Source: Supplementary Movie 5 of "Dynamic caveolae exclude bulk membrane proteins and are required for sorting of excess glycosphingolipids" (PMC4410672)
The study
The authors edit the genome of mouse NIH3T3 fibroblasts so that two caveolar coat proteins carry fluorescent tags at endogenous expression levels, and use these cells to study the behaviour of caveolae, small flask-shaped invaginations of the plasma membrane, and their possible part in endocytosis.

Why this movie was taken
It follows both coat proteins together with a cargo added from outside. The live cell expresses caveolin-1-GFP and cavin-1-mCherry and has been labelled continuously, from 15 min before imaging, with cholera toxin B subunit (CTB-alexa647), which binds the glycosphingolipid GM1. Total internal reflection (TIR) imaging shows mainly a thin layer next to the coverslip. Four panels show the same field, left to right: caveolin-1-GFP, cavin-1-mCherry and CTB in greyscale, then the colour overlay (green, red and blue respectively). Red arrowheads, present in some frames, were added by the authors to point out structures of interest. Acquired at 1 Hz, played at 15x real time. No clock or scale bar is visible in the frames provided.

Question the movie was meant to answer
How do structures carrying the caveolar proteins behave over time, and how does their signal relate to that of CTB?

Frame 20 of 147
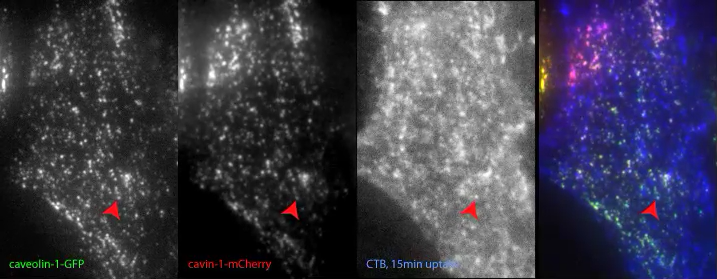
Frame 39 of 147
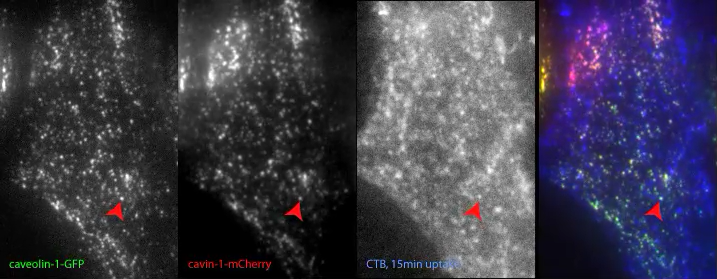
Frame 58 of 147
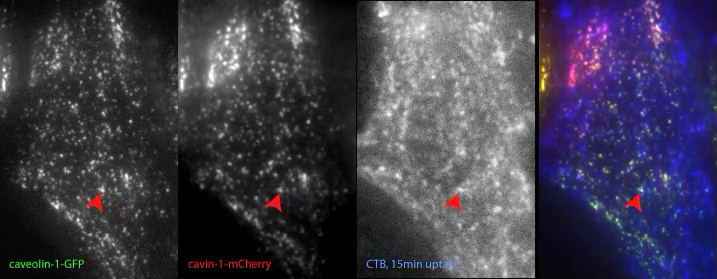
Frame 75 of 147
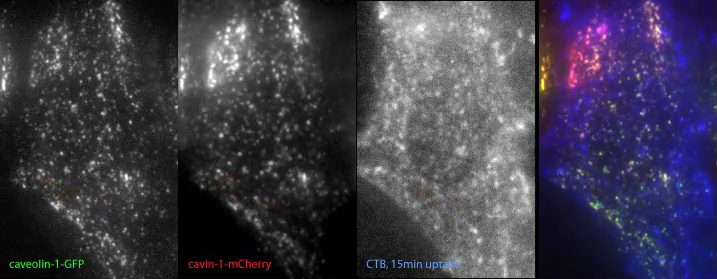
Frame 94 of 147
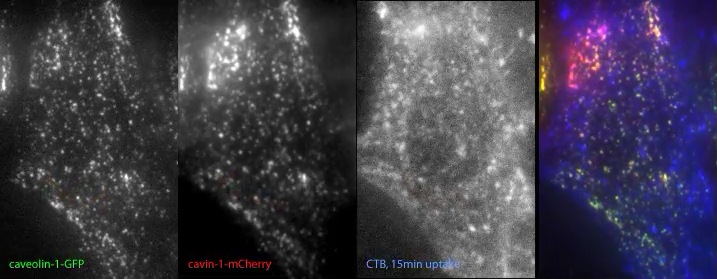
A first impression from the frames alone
The carrier's CTB changes relative to its coat: bright around the stop, then lost on the last run. Seen: CTB at the arrow tip is a modest spot in frames 1-38, looks brighter at frame 46, and forms a short bright elongated patch at frames 55-59 beside the resident caveola. According to the notes it then leaves weaker and CTB is indistinguishable on the final run, while both coats remain. Inference: the carrier could pass GM1-bound cargo to a docked partner (transient fusion or a CTB-positive endosome met at the stop) while keeping its coat. Alternatives are two overlapping CTB spots, a varying membrane background, movement in z, or arrowhead compression residue. Coated carriers losing cargo without losing coat would bear directly on the endocytosis question.

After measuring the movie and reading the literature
Caveolar carrier dims on leaving; cargo hand-over not shown
In one event, a moving caveola-coated carrier pauses beside a resident caveola and leaves with cholera-toxin signal still on it; the toxin then looks about half as bright relative to one coat protein, but no hand-over could be shown, and the three colours of each frame seem to have been recorded at slightly different moments.

This rests on one event in one cell (1 of 3 arrowed carriers in Movie 5; 0 of 1 other CTB movie). The deciding tests, raw simultaneous-channel data over many stops and quenchable CTB, cannot be run here.

The question is whether a caveola-coated carrier, seen with bound cholera toxin (CTB), gives that cargo to a resident caveola beside which it pauses while keeping its coat.

Before the pause, CTB rises and falls with the coat (r=0.80 with caveolin-1, 0.76 with cavin-1), as a vesicle moving slightly in depth would show. The brightening at frame 46 is mostly this. The elongated patch at frames 55-59 is the carrier beside a second CTB spot already present at frames 43-46.

At departure, frame 61, caveolin-1 has hardly left, yet CTB shows a compact spot 9 pixels along the route, with CTB/cavin 0.64 against 0.59 in the pause. CTB/caveolin-1, however, is already down to 0.29, in an image where the caveolin-1 spot is still merged with the stop region. In 3 of 3 steps longer than 5 pixels CTB lies 0.6-0.8 of a frame ahead of caveolin-1; a smaller step does not show the cavin-to-CTB order. I infer, but cannot test, that the colours were exposed in turn. Looking for CTB at the coat position therefore under-reads it during runs. Placed correctly, it stays above shifted control paths (46 against 12.7±11.4), though frames 62-66 alone are only weakly above background.

Something does fade: CTB/cavin halves over frames 62-66, even when the carrier is nearly still, and the authors' Fig. 3a, apparently the same event rotated, agrees. Caveolin-1 dims too, coat ratios vary with place, and residue and inter-frame compression affect the region. Another carrier read a similar low ratio for one frame without stopping. A modest real loss is not excluded.

On the receiving side, CTB at the carrier's stop position falls back to 11±7. The resident's change is -0.2 to +26 depending on the windows chosen, ordinary with the full early baseline (38% and 16% of puncta as high) but in the top 2-9% with later baselines, when the carrier lay nearby. That is not evidence for hand-over, nor does it rule it out.

The paper reports these carriers as CTB-positive without tracing their CTB. Fusion of caveolar carriers with endosomes is an established idea. Verdict: dimming partly confirmed, 'lost' overstated, hand-over not supported; mostly an imaging effect is likeliest.

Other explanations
1. Cargo passed to the resident by transient fusion: about 6%. For: lower T/C afterwards; T/G 0.29 at frame 61; the resident's rise is in the top 2-9% of puncta with late baselines. Against: T/C 0.64 at frame 61; the carrier's stop position returns to 11±7; the rise is -0.2 (38%) or +10.9 (16%) with the full early baseline; resident GFP unchanged; in frames 1-20 it already had T 32±10. Not excluded.
2. Real partial CTB loss around or after departure (separation of a CTB-rich part or a tubule): about 17%. For: T/C 0.64 to 0.33; Fig. 3a at 15 s. Against: one event; deficit roughly 20-37 units against noise of 11-19.
3. Overlap of two CTB spots: very likely for the elongated patch; does not explain the later fade.
4. Movement in z: likely contributes, but alone should dim all colours; cavin falls less.
5. Arrowhead compression residue: visible in frames 62-70; arrowhead masked, residue not.
The remaining 12% is unassigned.

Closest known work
Nearest opened: PMC4410672 (source). Same: the event itself, in Fig. 3a and Movie 5. Different: CTB change not discussed.
PMC7939723 (review, passages opened): detached caveolae can fuse with early endosomes or return to the plasma membrane, citing Pelkmans 2004 and Pelkmans & Zerial 2005. Same: coated carriers fusing with other membranes. Different: no carrier-to-resident CTB trace in the passages read. From memory, not opened: Pelkmans 2004 on caveolar vesicles docking at endosomes with cargo release and coat retention.
PMC7239661 (passages opened): TIRF tracking of caveolae after GM1 or LacCer loading; mobility, not cargo exchange.
PMC9359993 (abstract only): kiss-and-run cargo flow between Rab5 vesicles and sorting endosomes; other carrier.
What is left as new: only an unproven fall in CTB relative to coat in one carrier. Six searches showed no report of CTB exchange between a moving and a resident caveola among the titles and openings returned.

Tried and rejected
CTB measured at the GFP position: rejected once the between-channel lag was found. Ring-background core mean replaced by masked Gaussian amplitude. Overlay blue falls from 108-117 to 36-40 in frames 62-66: consistent with dimming, but the same exposure with coarse colour coding and no null. Frames 67-69: separate CTB spot and residue. Resident gain: five baseline/window choices gave 38%, 16%, 9%, 4.6% and 2% of puncta as high; choice-dependent, and the late baselines are contaminated by the carrier, so not accepted and not excluded. Carrier 2 in frame 110: track lost. Carrier 3 after frame 124: coat signal gone and a CTB spot stays 2-3 px away, identity uncertain.

